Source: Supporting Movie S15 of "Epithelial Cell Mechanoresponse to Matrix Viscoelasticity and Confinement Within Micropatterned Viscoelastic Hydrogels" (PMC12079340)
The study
The authors make polyacrylamide hydrogels that are soft (about 0.3 kPa) or stiff (about 3 kPa), each in an elastic and a more viscoelastic version, coat them with fibronectin evenly or in 5 µm lines, and examine spreading, adhesion and migration of single MCF-10A human breast epithelial cells.

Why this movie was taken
It is one of four movies, one per gel type, of focal adhesions in live cells on evenly coated gels. This one is the stiff elastic gel. A single cell expresses talin-GFP (CellLight BacMam 2.0), which labels focal adhesions. The image is a single grey panel that appears contrast-inverted, so darker should mean more talin-GFP. 100× objective, 37 °C; one frame every 15 s for 30 min (121 frames), clock in mm:ss, scale bar 10 µm. The caption gives only the movie number; the gel type comes from the supplementary list, and the frame interval fits the evenly coated gels.

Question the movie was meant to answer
How does the talin-GFP signal at adhesions behave over 30 min in a cell on this gel, and does the cell change shape or position?

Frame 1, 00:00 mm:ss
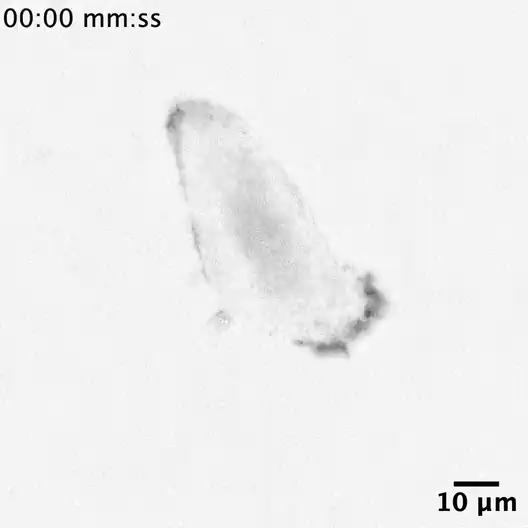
This MCF-10A cell grips the fibronectin on the gel through integrins, and talin is the link that makes the grip mechanical: its head binds and activates integrin, while its rod binds actin. In other cells, actomyosin pull unfolds parts of the rod, exposing vinculin sites that reinforce the adhesion. A substrate of about 3 kPa that does not relax should let that tension persist, so the experiment asks whether talin assemblies stay, grow, slide or disassemble over 30 min, and whether the cell moves with them.

At the start the cell is already spread and polarised, roughly 70 µm long. Talin-GFP is concentrated very unevenly: a broken crescent of dense patches rims one broad end, a smaller accumulation marks the opposite pole, and a thin line follows one long side, probably adhesions along a tensed edge. The diffuse signal through the middle is most likely unbound talin in the thicker cell body.

The crescent suggests that anchorage is concentrated at this end, but one frame cannot say whether it is an advancing front or a retracting rear. Its broad, soft-edged patches could also include talin in folded or ruffling membrane, rather than only discrete focal adhesions.

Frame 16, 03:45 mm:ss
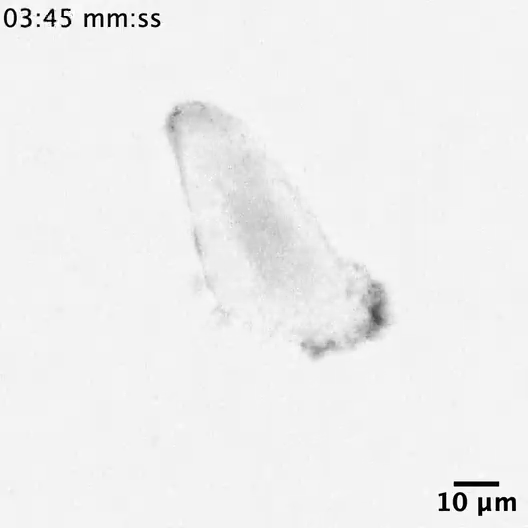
The broad end is behaving like an active, ruffling margin while the rest of the cell changes little. Its talin-rich patches change shape within 30 to 45 s: the patch on the flank thins out by about 01:15 as signal gathers nearer the tip, the tip signal then breaks up and spreads along the rim, and by 03:45 there is again a dense tip patch and a smaller flank patch. In CHO cells even nascent adhesions that fail to mature last about 6 to 7 min, and maturing ones more than 15 min (PMC8009661), whereas a linear ruffle forms within about a minute (PMC11507850). Much of this signal is therefore probably talin in folding membrane, and the earlier reading of the crescent as concentrated anchorage looks too strong.

The short talin streak on the side keeps its place, which makes it the better candidate for a load-bearing adhesion. The opposite pole keeps its talin focus but draws in by about 1 µm, while the rim beside the tip gains about 2 µm and the flank edge slips back slightly. The two ends have thus shifted the same way, which favours a protrusive front at the broad end over a retracting rear, but steps this small do not prove it.

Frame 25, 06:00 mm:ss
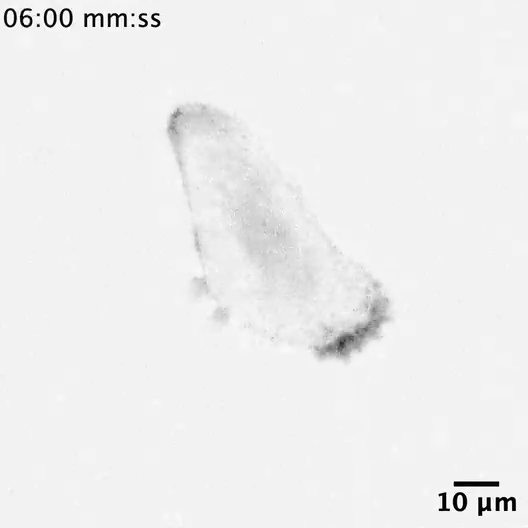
The ruffling margin is shifting its activity around the broad end of the cell. Talin-GFP stays densest at the tip until about 04:30, breaks into smaller clumps by 05:00, then builds along the flank, so that by 06:00 a nearly continuous band peaks roughly 10 µm from the old maximum. A shift that large in about 90 s is too fast for mature adhesions to slide, so talin is probably leaving one site and collecting at another as a ruffle or short-lived protrusion travels along the edge.

Between the tip and the flank, the rim bulges outward by about 2 µm, while the lumpy shoulder on the other side of the tip flattens. The margin is reshaping, with little further advance of the tip.

At the other corner of this end, a small rounded outgrowth that was already there at the start regains its talin signal, and a second one beside it becomes distinct by 05:00. They may be blebs or small ruffles, since their weak talin signal does not suggest strong adhesion. The side streak holds, and the opposite pole draws in by less than 0.5 µm more.

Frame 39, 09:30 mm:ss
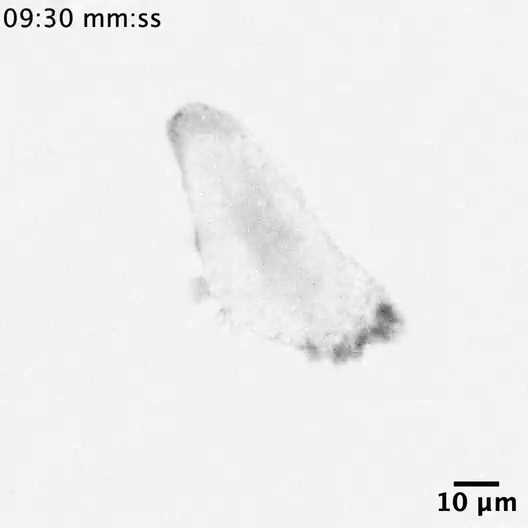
The ruffling margin swings its talin back toward the tip, reversing the earlier shift. The flank band weakens from 06:30, signal gathers near the tip by 07:15, and a dense stretch from tip to flank persists through 08:15. By 09:30 it has become a strong tip patch and separate flank lumps, reaching 2 to 3 µm farther along the rim. This back-and-forth suggests repeated local protrusion and folding, probably driven by bursts of actin assembly, rather than one wave circling the edge.

The tip now reaches about 3 µm farther out, while the opposite pole draws in by only about 0.5 to 1 µm, so the cell is mainly lengthening at its front. Since the start the pole has come in by about 2 µm in all, a first sign that the rear follows slowly.

One of the two small outgrowths shrinks to a faint remnant by about 08:15 while the other persists. At the pole, the compact talin focus weakens as a broader, diffuse cap spreads behind it. Thicker membrane or a slight focus change could explain this, making it a weaker adhesion candidate than the persistent short streak on the side.

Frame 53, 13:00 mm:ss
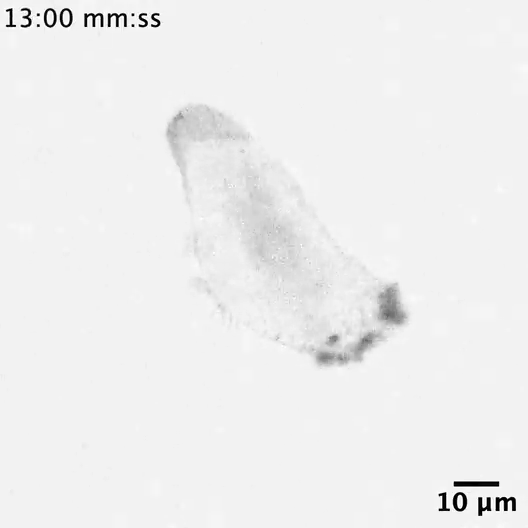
The broad end keeps ruffling and extends its active margin farther round the tip, away from the flank. Talin-GFP packs into a dense tip focus by 10:00, then stretches by 11:15 into a band about 10 µm long, with a separate flank patch. By 12:30 signal reconnects much of the gap, and by 13:00 it has split again. The rim adds about 3 µm at that corner but does not advance at the tip. The opposite pole moves in by only about 0.2 µm, so in this interval the margin mainly reshapes, although the diffuse cell body has drifted about 2 µm toward the broad end since the start.

A small talin spot is distinct by 13:00, about 6 µm inside the outer edge of the flank. It may be a ruffle folding back over the cell or a new adhesion; its persistence should help separate these.

The short side streak, stable until now, fades between 10:00 and 11:15, and by 13:00 the edge beside it bulges slightly outward. Probably an adhesion there disassembled and tension eased, although a focus change could contribute. The remaining outgrowth also shrinks to a faint remnant.

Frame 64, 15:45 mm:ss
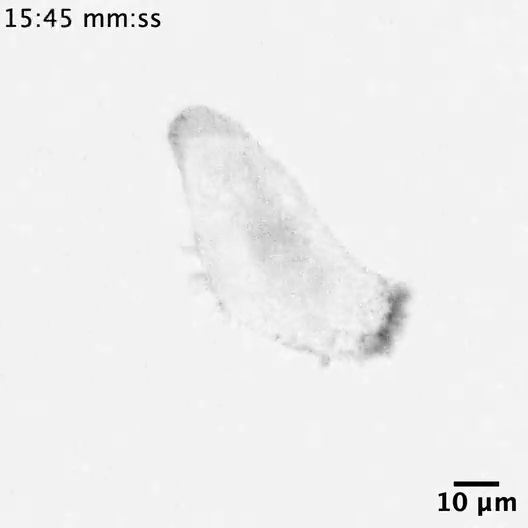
The cell concentrates its ruffling at the tip and shuts it down along the flank. The flank's talin-GFP band thins within 30 s and is nearly gone by 14:30, leaving a thin edge and a small nub. Tip signal breaks into three clumps around 14:30 to 14:45, then merges by 15:45 into a band about 15 µm long. Beneath this band the rim gains about 2 µm while the flank edge slips back by 1 to 2 µm, so the protrusive zone is both shifting and advancing, probably as actin assembly falls on the flank and continues at the tip.

The inner spot has nearly disappeared by 13:30, which favours a folded ruffle or very brief contact over a stable adhesion. A tiny spot farther along the flank edge stays put throughout, a better adhesion candidate.

On the long side nearest the flank, fine spikes about 2 to 3 µm long become clear from 14:30, where the edge seems to have drawn in slightly. They are probably retraction fibres still attached to the gel, though filopodia are possible. The opposite pole moves in by less than 0.5 µm, but the cell body now lies about 3 µm nearer the broad end than at the start while the tiny spot has not moved, so the cell is creeping forward slowly.

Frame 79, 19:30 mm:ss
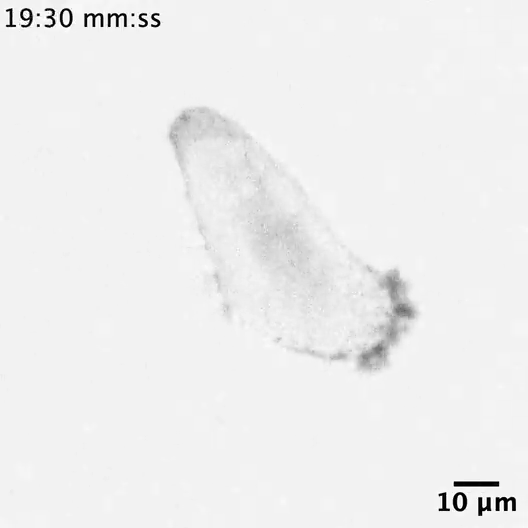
The cell breaks its single tip protrusion into several smaller ones while drawing in the long side behind the flank. Talin-GFP stays in a nearly continuous tip band until about 17:00, gathers toward the flank by 17:30 as the opposite corner thins, then returns to that corner by 18:15. By 19:30 it sits in three lobes, two of which extend the margin's corners by about 3 µm while the tip itself gains only about 1 µm. Actin assembly is probably now patchy along the rim, with local protrusions and folds competing.

The long side pulls in by about 2 µm and straightens, and its spikes shorten and largely disappear by 19:30. This strengthens the retraction-fibre reading: contractile tension probably drew the edge in and the fibres detached or were resorbed.

The flank nub is lost, but talin builds along the flank edge into a streak by 19:00, either a growing adhesion or a ruffle. The tiny flank spot persists without moving. The opposite pole moves in by only about 0.2 µm, so the cell is now about 3 µm longer than at the start, but the cell body has come about 4 µm toward the broad end and is following it.

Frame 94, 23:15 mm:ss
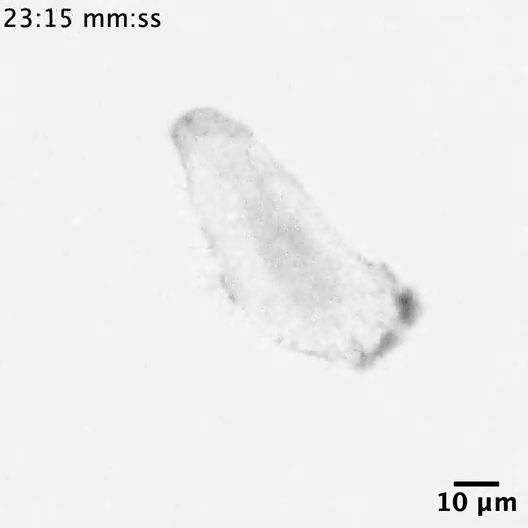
The cell resolves its three competing lobes into one dominant ruffle at the tip. Talin-GFP leaves the corner away from the flank by 20:45, condensing at the tip and flank corner. The flank-corner focus then breaks up within 45 s while tip signal spreads back, making a dense crescent by 22:30. By 23:15 this shrinks to a compact tip focus, with a weaker band toward the flank. Such fast turnover again fits actin-driven folding better than mature adhesion. The two corners draw back by 1 to 2 µm and the tip gains only about 1 to 2 µm, so lobes are being traded rather than built on.

Behind this unsteady rim the diffuse cell body moves about 1.5 µm farther toward the broad end, one of its faster stretches so far. Along the retracting long side, talin sharpens into a streak about 4 to 5 µm long from about 21:00, as the edge moves in roughly 1 µm and faint spikes remain outside it. This is probably an adhesion reinforced or sliding under contractile tension, though a membrane fold is possible.

The flank-edge streak dims back to its level before 19:00 but stays in place, so it outlasts any patch at the broad end; the tiny spot also persists. The opposite pole draws in by about 0.5 µm.

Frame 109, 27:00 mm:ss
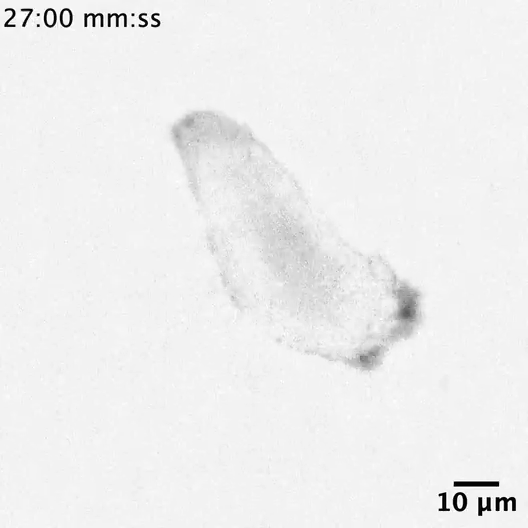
The broad end runs through another full ruffle cycle and gains little ground. Talin-GFP spreads from the compact tip focus into a nearly continuous crescent by 24:30, thickens toward the tip by 25:00, then splits into two tip lobes by 25:45. At 26:15 to 26:30 a small curl lies about 7 µm inside the outer edge between tip and flank, and it is gone by 27:00. That is how membrane lifting and folding back would look, and it strengthens the ruffle reading over stable adhesion. Talin ends in two foci, at the tip and flank corner, while the abandoned corner carries only a thin-outlined bulge, perhaps a bleb or weak ruffle.

On the long side, the streak persists as parts of the edge draw in by roughly 1 µm. It looks fainter and more diffuse after 26:00, but the whole image turns noisier at that moment, so this cannot be read as disassembly. The tiny flank spot persists. The opposite pole moves in by only about 0.3 µm, yet the cell body advances by more than 1 µm, so the cell is still creeping toward the broad end while its rim stalls.

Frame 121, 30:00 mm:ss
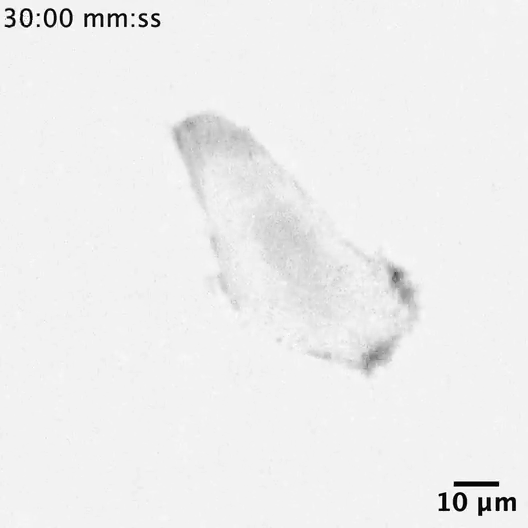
The cell swings its ruffling back to the corner it had abandoned. That corner's thin bulge collapses by 28:00 into short spikes with a small talin patch, while the tip focus shrinks and a talin band briefly links the tip to the flank corner. From 29:00 the tip signal spreads toward the old corner, and by 30:00 its densest point lies about 8 µm from the 27:00 tip focus. That corner therefore stayed able to restart protrusion, probably through renewed local actin assembly.

On the retracting long side, talin sharpens into separate streaks by about 28:30. The tiny flank spot and the flank-edge streak persist. At the opposite pole the talin cap spreads toward the cell body, and the signal just behind it nearly doubles between 27:00 and 30:00, perhaps because membrane thickens as the rear draws in, though defocus is possible.

Over 30 min the cell has moved as well as reshaped: the cell body and tip have advanced about 7 µm and the pole has followed by about 4 µm, while the tiny spot has shifted less than 1 µm since 10:00. Talin turned over rapidly at the ruffling margin, and only a few small, weaker sites behaved like lasting adhesions. One cell cannot show that the stiff elastic gel causes this.

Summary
This MCF-10A cell couples protrusion at one broad end to tension along its sides, with talin linking integrins to actin. At 00:00 it is already polarised. Between 03:45 and 15:45 talin-GFP swings from tip to flank (06:00) and back to a tip band, probably following local actin assembly and membrane folding. The protrusion divides into lobes by 19:30, condenses at the tip by 23:15, and returns to an abandoned corner by 30:00. The long side draws inward by roughly 4 µm, shedding fine spikes and gathering talin streaks, as expected if contractile tension pulls on adhesions there.

Beneath this unsteady rim the cell migrates slowly. Over 30 min the tip and the diffuse cell body each advance about 7 µm and the opposite pole follows by about 4 µm, so the cell lengthens by about 3 µm. The pole draws in mostly during the first 10 min, and the body moves fastest between about 17:00 and 27:00. The tiny flank spot shifts by less than 1 µm between 10:00 and 30:00, while the body moves about 5 µm, so stage drift cannot explain most of this movement if the spot is fixed to the gel.

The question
The strongest talin-GFP signal is unstable: it relocates along the broad margin within 30 to 90 s, faster than the 6 to 7 min reported for non-maturing nascent adhesions in CHO cells (PMC8009661) and close to the minute a linear ruffle takes to form (PMC11507850), so much of it is probably ruffles. A few weaker sites last longer, notably the tiny flank spot (about 10:00 to 30:00), the flank-edge streak (about 19:00 to 30:00) and the long-side streaks (about 21:00 to 30:00), but talin alone cannot prove they are mature adhesions. The shape and position answers are clear: the margin remodels, the long side retracts, and the cell shifts by several micrometres toward its ruffling end. In the companion movies, the cell on stiff viscoelastic gel stays compact, about 20 µm across, with a thin talin rim, and the cell on soft elastic gel shortens without a sustained ruffling margin. With one cell per gel, the gel's effect cannot be judged.

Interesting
First, talin is densest where the margin changes fastest. It may enter ruffles with actin, or simply look dense where membrane is thick. Ruffling has been linked to inefficient lamellipodial adhesion (PMC11507850), which would fit a busy rim in a slowly moving cell. I am fairly confident of the ruffling and unsure of recruitment; TIRF imaging with a membrane marker and paxillin would separate these.

Second, the corner abandoned by 23:15 restarts by 30:00. Local Rac or Arp2/3 activity could persist or be re-triggered there, or lobes could compete for a limited actin supply. The switch is clear, but its cause is a guess; a Rac biosensor and Arp2/3 inhibition would test it.

Third, the opposite pole's compact talin focus at 00:00 weakens as a broad cap grows by about 10:00, and the cap spreads toward the cell body after 26:00. This could be rear membrane thickening as the pole draws in, a thin secondary lamella, or defocus. The cap's straight inner border may be sharpened by video compression, and the image changes quality at 26:00, but the spread continues after that. Confidence is moderate that it changes and low on why; z-stacks with actin and myosin labels, plus beads in the gel to map traction, would help.

